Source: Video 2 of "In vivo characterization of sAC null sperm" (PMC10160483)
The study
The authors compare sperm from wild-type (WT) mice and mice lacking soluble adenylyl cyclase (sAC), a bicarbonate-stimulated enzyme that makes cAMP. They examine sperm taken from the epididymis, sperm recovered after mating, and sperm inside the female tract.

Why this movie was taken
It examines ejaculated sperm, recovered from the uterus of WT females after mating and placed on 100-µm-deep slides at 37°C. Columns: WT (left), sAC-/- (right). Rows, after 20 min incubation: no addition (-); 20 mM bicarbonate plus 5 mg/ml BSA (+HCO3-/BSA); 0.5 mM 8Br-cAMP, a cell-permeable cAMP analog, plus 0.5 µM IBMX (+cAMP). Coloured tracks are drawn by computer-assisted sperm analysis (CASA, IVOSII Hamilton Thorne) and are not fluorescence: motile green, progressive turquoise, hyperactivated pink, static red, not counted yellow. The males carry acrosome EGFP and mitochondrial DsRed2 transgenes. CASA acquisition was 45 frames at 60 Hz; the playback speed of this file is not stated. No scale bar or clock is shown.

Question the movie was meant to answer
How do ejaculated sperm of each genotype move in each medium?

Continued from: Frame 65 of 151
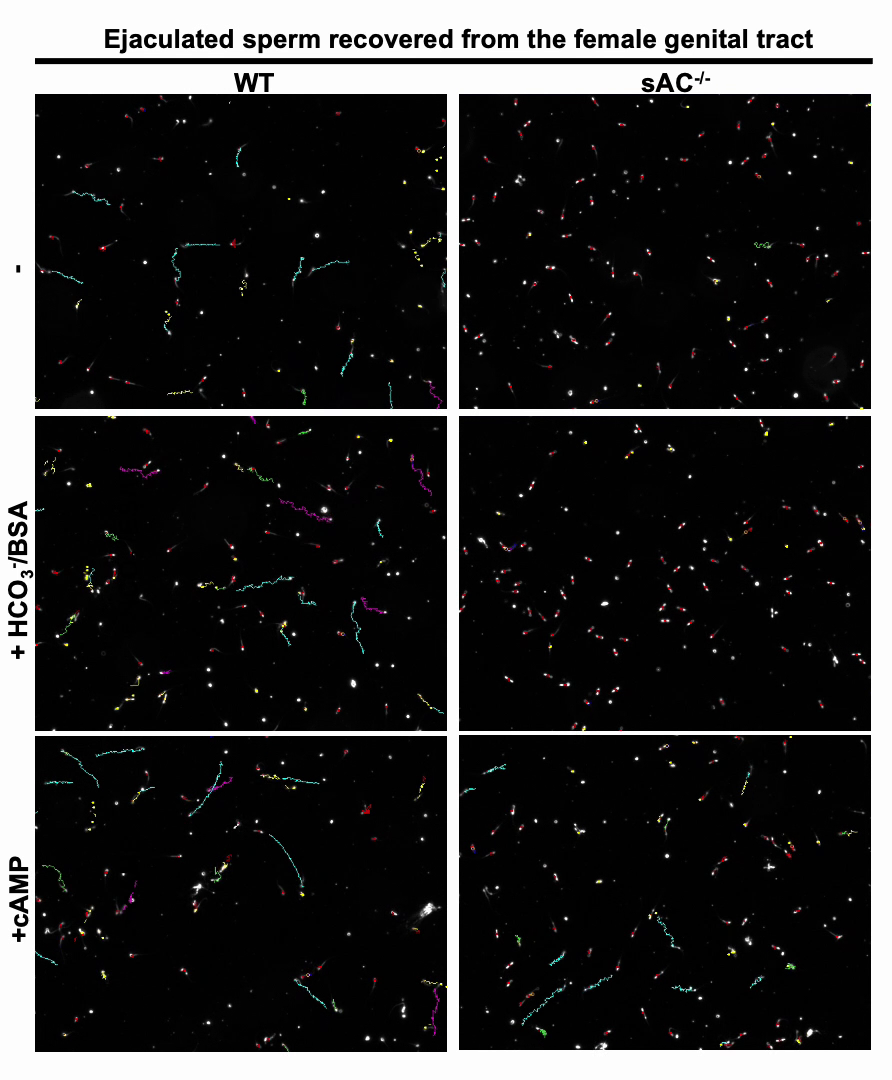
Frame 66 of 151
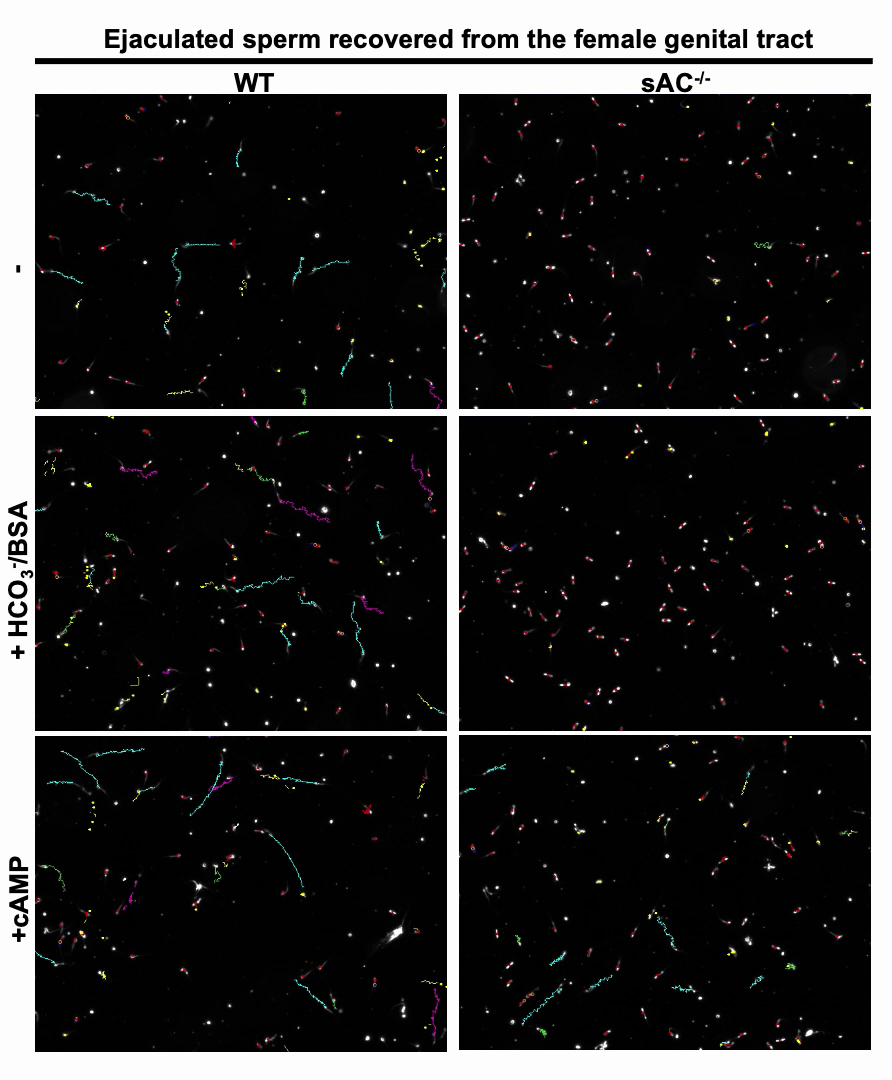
The agglutinated WT sperm under cAMP are back at the start of their recorded swim. In one step the group returns about two body lengths to the narrow spindle with one flagellum slanting ahead. This is 23 frames after the last reset, so that flagellum has not re-emerged; the same moment is replaying.

The reset also makes single-cell travel easy to read. In the same field, the sperm on the long curved track jumps from its lower end to its upper end, so it swam down a smooth arc. A steady curve probably reflects a flagellum bending more to one side, although swimming near the slide surface could also cause it. Some WT sperm in bicarbonate/BSA switch ends too, including one on a hyperactivated track, confirming that their zigzag beat produces net travel.

sAC-null sperm in bicarbonate/BSA, whose clip restarts in the same step, show almost no comparable displacement, so any flagellar movement they make is not yielding useful progress. The untreated and cAMP-treated null clips had restarted one frame earlier, so this step cannot test them.

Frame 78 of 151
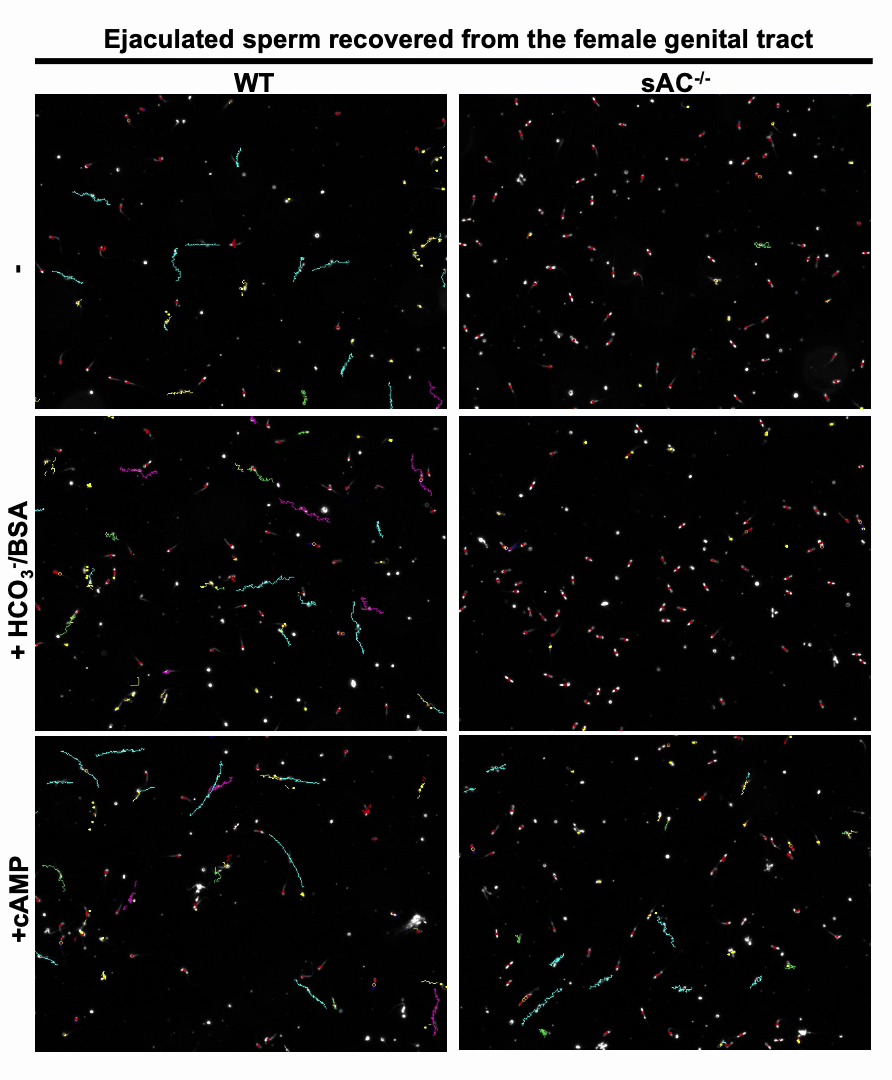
The agglutinated WT sperm under cAMP gain a little over one body length as the spindle opens into a fan, but this is 12 frames after a restart, the same point in the loop as frame 55. The matching travel and shape, including the faint flagellum swept sideways at the group's front, are therefore a replay, not proof that the flagella repeat this cycle.

The group passes close to two static sperm, which shift or turn slightly but are not carried along. Their small movements could be weak beating or fluid stirred by the group, so a static track does not by itself mean a dead flagellum. That caution applies to the sAC-null sperm in bicarbonate/BSA, which again make no clear headway, and to all but the one zigzagging cell without additions. It also applies under cAMP: one null cluster stays in place while its arms swing and rearrange, so bound cells there are probably active, although passive turning could look similar.

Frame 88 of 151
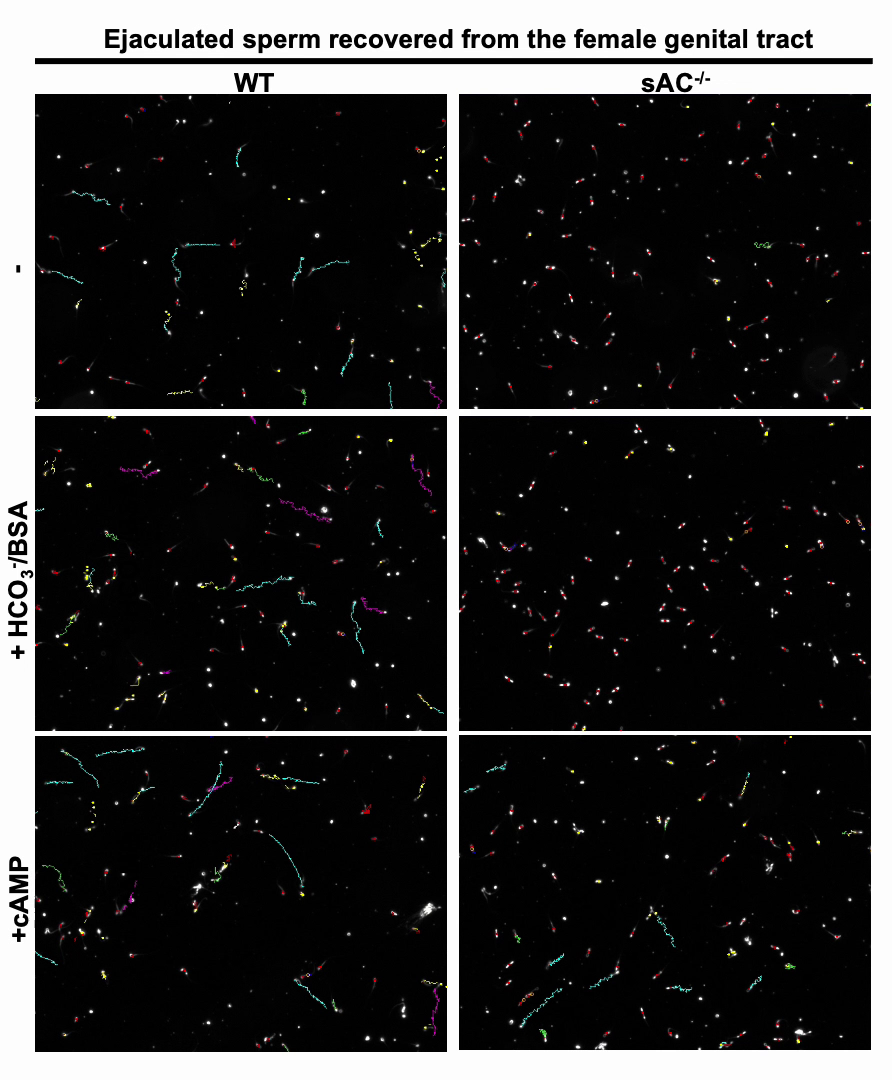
The agglutinated WT sperm under cAMP gain about another body length as the fan gathers into a compact block of parallel streaks, with a trailing bundle and a leading projection. This is 22 frames after the restart, the same point as frame 65, so the sustained pace through regrouping is being replayed rather than confirmed.

One neighbour is more informative. A sperm beside the group's path turns and ends up slightly rearward and nearer to that path. Tail-driven swimmers push fluid backward and draw it in from the sides, so the group's flow may have displaced it, but the tails come very close and the cell's own beating could do the same.

Nearby, a cell on a zigzag "not counted" track now appears at the track's far end, with its flagellum probably behind it. Such cells can therefore be swimming, and counted classes may miss some motility.

sAC-null sperm in bicarbonate/BSA still show no clear headway; without additions, where the clip has just restarted, only the one zigzagging cell is visibly displaced.

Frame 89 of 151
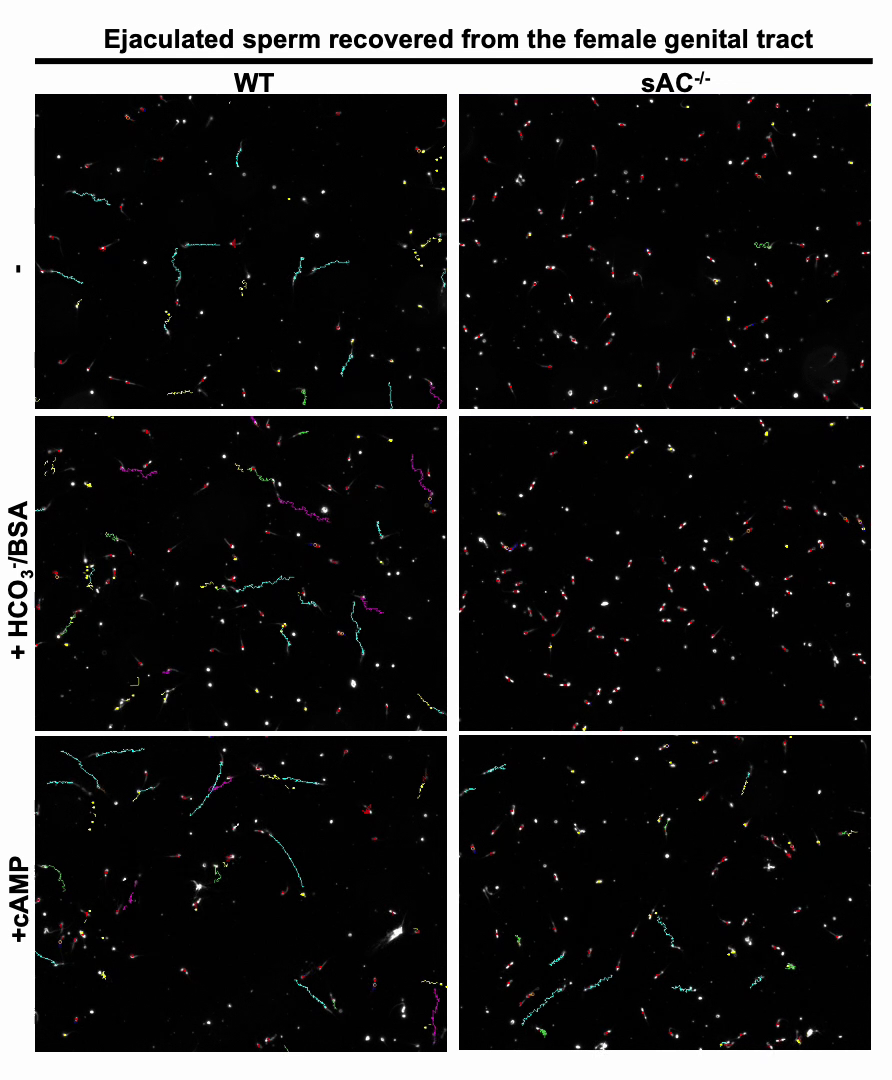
WT sperm in bicarbonate/BSA show here what hyperactivation costs in open fluid. The clip restarts again, 23 frames after the last reset, and two neighbours switch ends of their tracks: a hyperactivated cell and a progressive one that had swum in a quite different direction, so flow did not carry them. Over the same acquisition the hyperactivated sperm gained only about half its neighbour's net distance. Its large asymmetric bends probably put more force into swinging the head sideways; in other work, this beat helps sperm detach from oviduct glycans (PMC9019019).

Under cAMP, the WT cell on the "not counted" track is no longer clearly visible near it at the clip's start. That track reaches the field edge, so the sperm probably swam in mid-acquisition and left too little path to classify.

The null fields give the sharpest contrast. Under cAMP, null sperm switch ends, and the best of them gained roughly four-fifths of the longest WT path under cAMP, so a flagellum without sAC can come close to WT travel. In bicarbonate/BSA, null sperm show almost no displacement at the same reset.

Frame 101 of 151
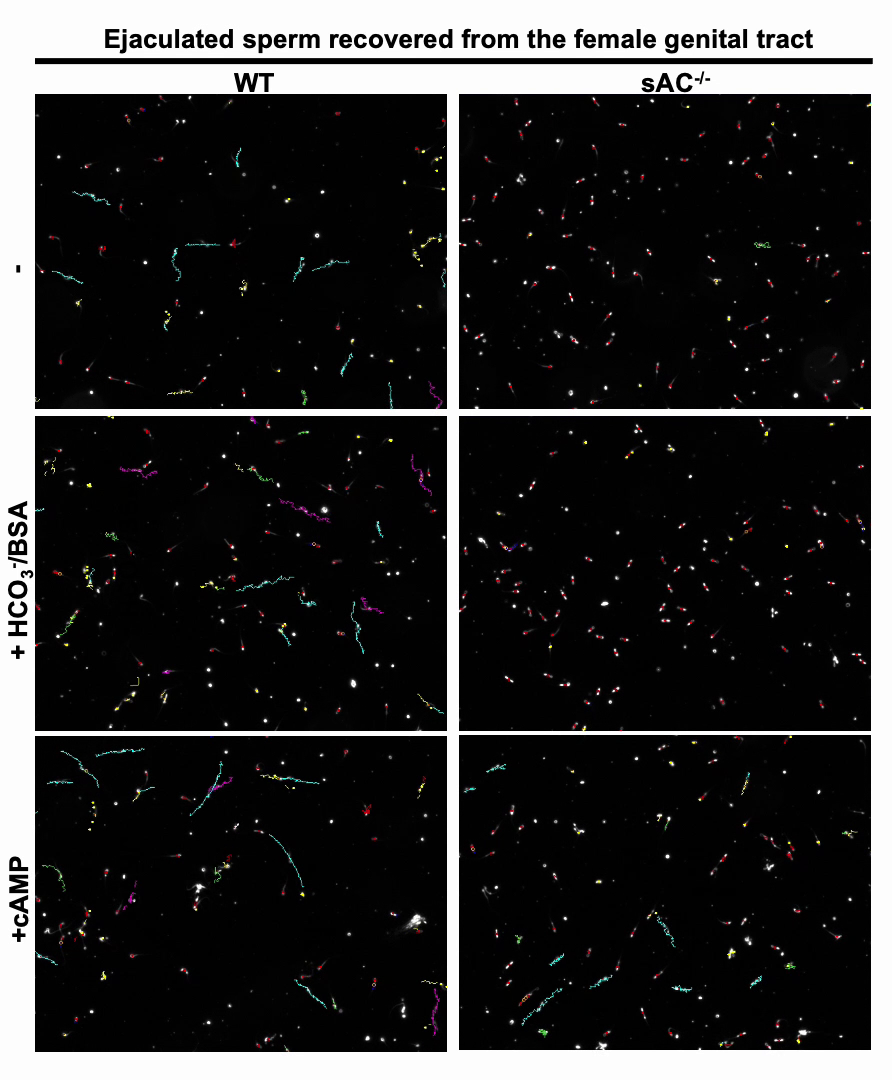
The "not counted" WT sperm under cAMP is probably just entering its field. No cell was clear beside that track at the clip's start, but 12 frames later a faint, elongated body lies near its field-edge end; ten frames further into the loop, as seen at frame 88, it occupies the far end. That order supports late entry, so the flagellum can be driving vigorous swimming even though CASA had too little path to classify. The body is too faint to identify with certainty.

The agglutinated group again gains a little over one body length as its spindle opens into a fan, at the same loop point as frames 55 and 78, so this is a replay rather than new evidence of coordination.

Under cAMP, the adjoining pair of null sperm barely shifts, while other null cells advance along their tracks. sAC-null sperm in bicarbonate/BSA still make no clear headway, and without additions only one zigzagging cell gains ground, so effective propulsion without added cAMP remains rare.

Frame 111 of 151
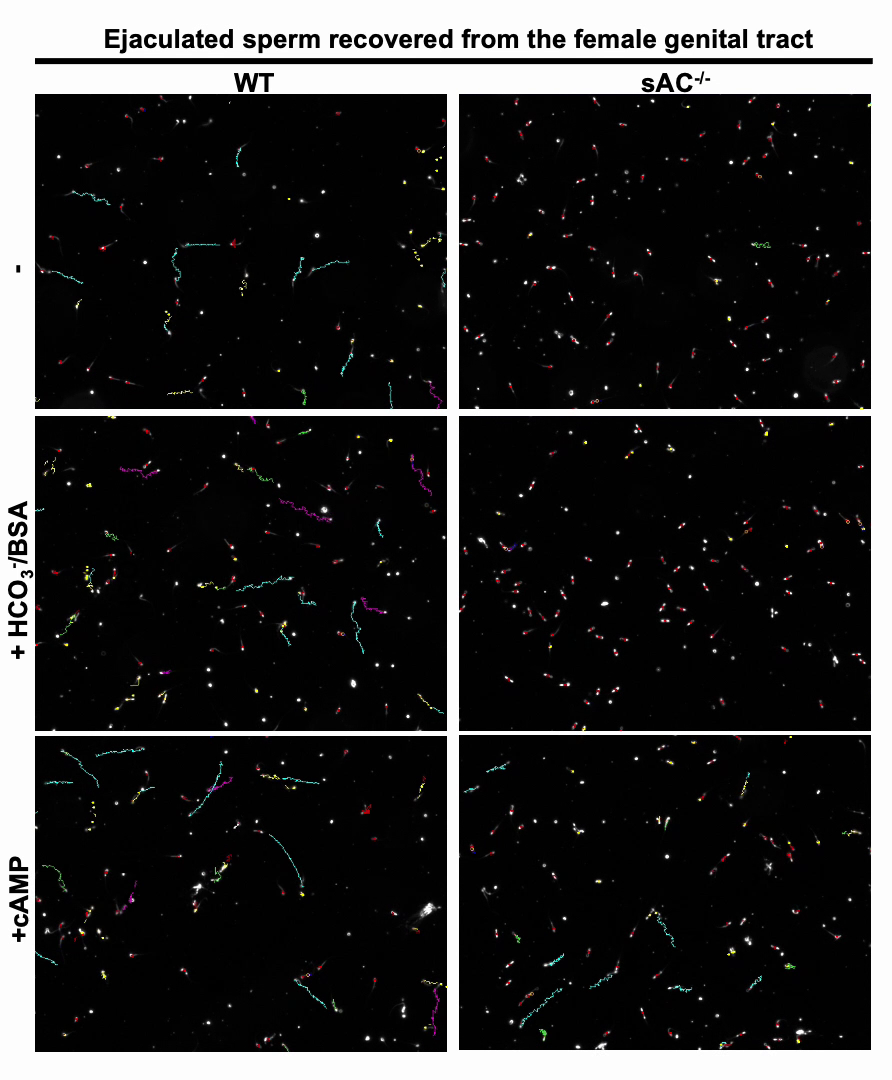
The "not counted" WT sperm under cAMP does swim in from the field edge: within this single pass of the clip, its faint body moves from the edge to the far end of its zigzag track, with its flagellum probably behind it. This supports my late-entry reading, although the head was indistinct at the start.

The cell also offers a fair speed comparison with the agglutinated group, because both are followed over the same ten frames in the same field. The single sperm's net travel is only slightly greater, by about a fifth at most, since much of its motion is side to side. The group therefore keeps pace with this zigzagging cell while lagging well behind the smoothest long-track swimmer. Whether joining costs speed depends on which cell it is compared with; opposing flagella may slow the group, while a straighter course helps it.

The group's advance and tightening, and its neighbour's shift, replay frames 65 and 88. sAC-null sperm in bicarbonate/BSA still make no clear headway, and without additions only one zigzagging cell advances.

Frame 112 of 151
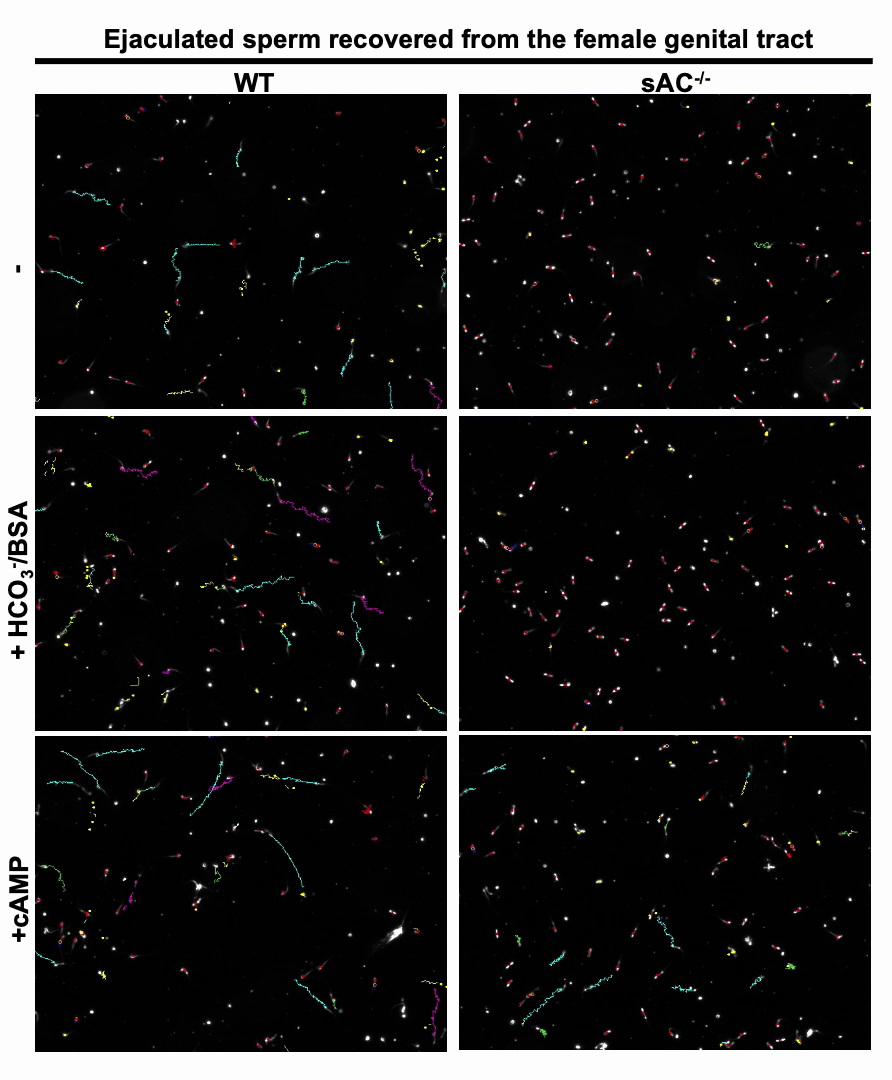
The WT sperm under cAMP show that joined cells can be active without going anywhere. The clips have restarted, 23 frames after the last reset. The swimming group returns about two body lengths to its spindle shape, but the second clump, in the middle of the field, keeps its place and changes only the arrangement of its arms. Its net travel over the whole acquisition is therefore close to zero. This supports my earlier reading that its flagella point in opposing directions and cancel, although heads stuck to the slide would look similar.

The cAMP-treated nulls show the same two behaviours: a small clump with a trailing tail jumps back by about its own length, so it had travelled that far, whereas a cross-shaped cluster rearranges its arms in place. Individual null sperm also switch ends of progressive tracks, while an adjoining pair stays nearly put.

The "not counted" WT cell is again not distinct along its track at the clip's start, as late entry predicts. sAC-null sperm in bicarbonate/BSA show almost no displacement at this shared reset; without additions, one cell on a short zigzag track is the exception.

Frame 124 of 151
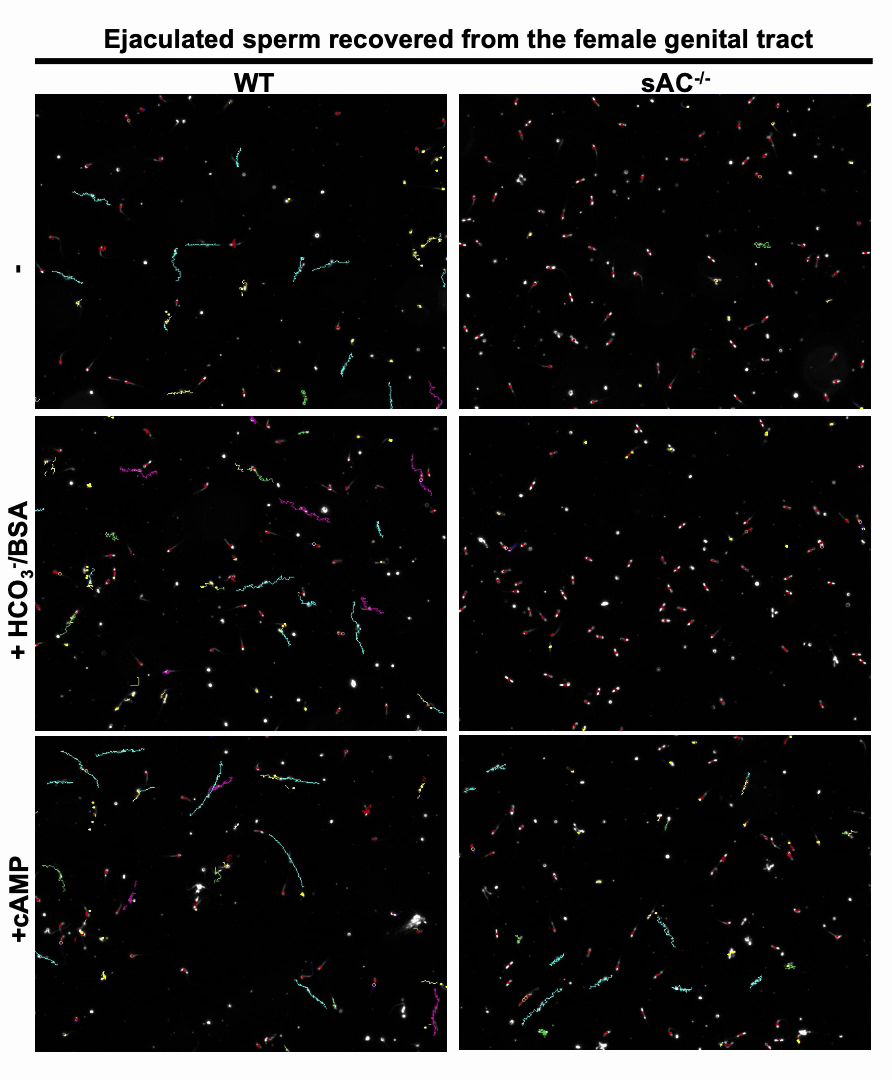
The agglutinated WT sperm under cAMP advance gradually by a little over one body length as their spindle opens into a fan. This is 12 frames after the restart, the same loop point as frames 55, 78 and 101, so it is a replay and adds no evidence about speed or coordination.

A static sperm flanking the group's path shifts slightly, more toward the group's path than along it, and turns a little. Tail-driven swimmers generally push fluid out ahead and behind and draw it in from the sides, so the group's flow may have pulled this cell inward. Its own weak beating is an equally plausible cause.

The second clump changes outline without travelling, and the late-entering WT cell is again faint near the field edge. The small null clump under cAMP gains more than half its own length in the same interval, with a tail trailing. sAC-null sperm in bicarbonate/BSA still make no clear headway; without additions, only the one zigzagging cell does.

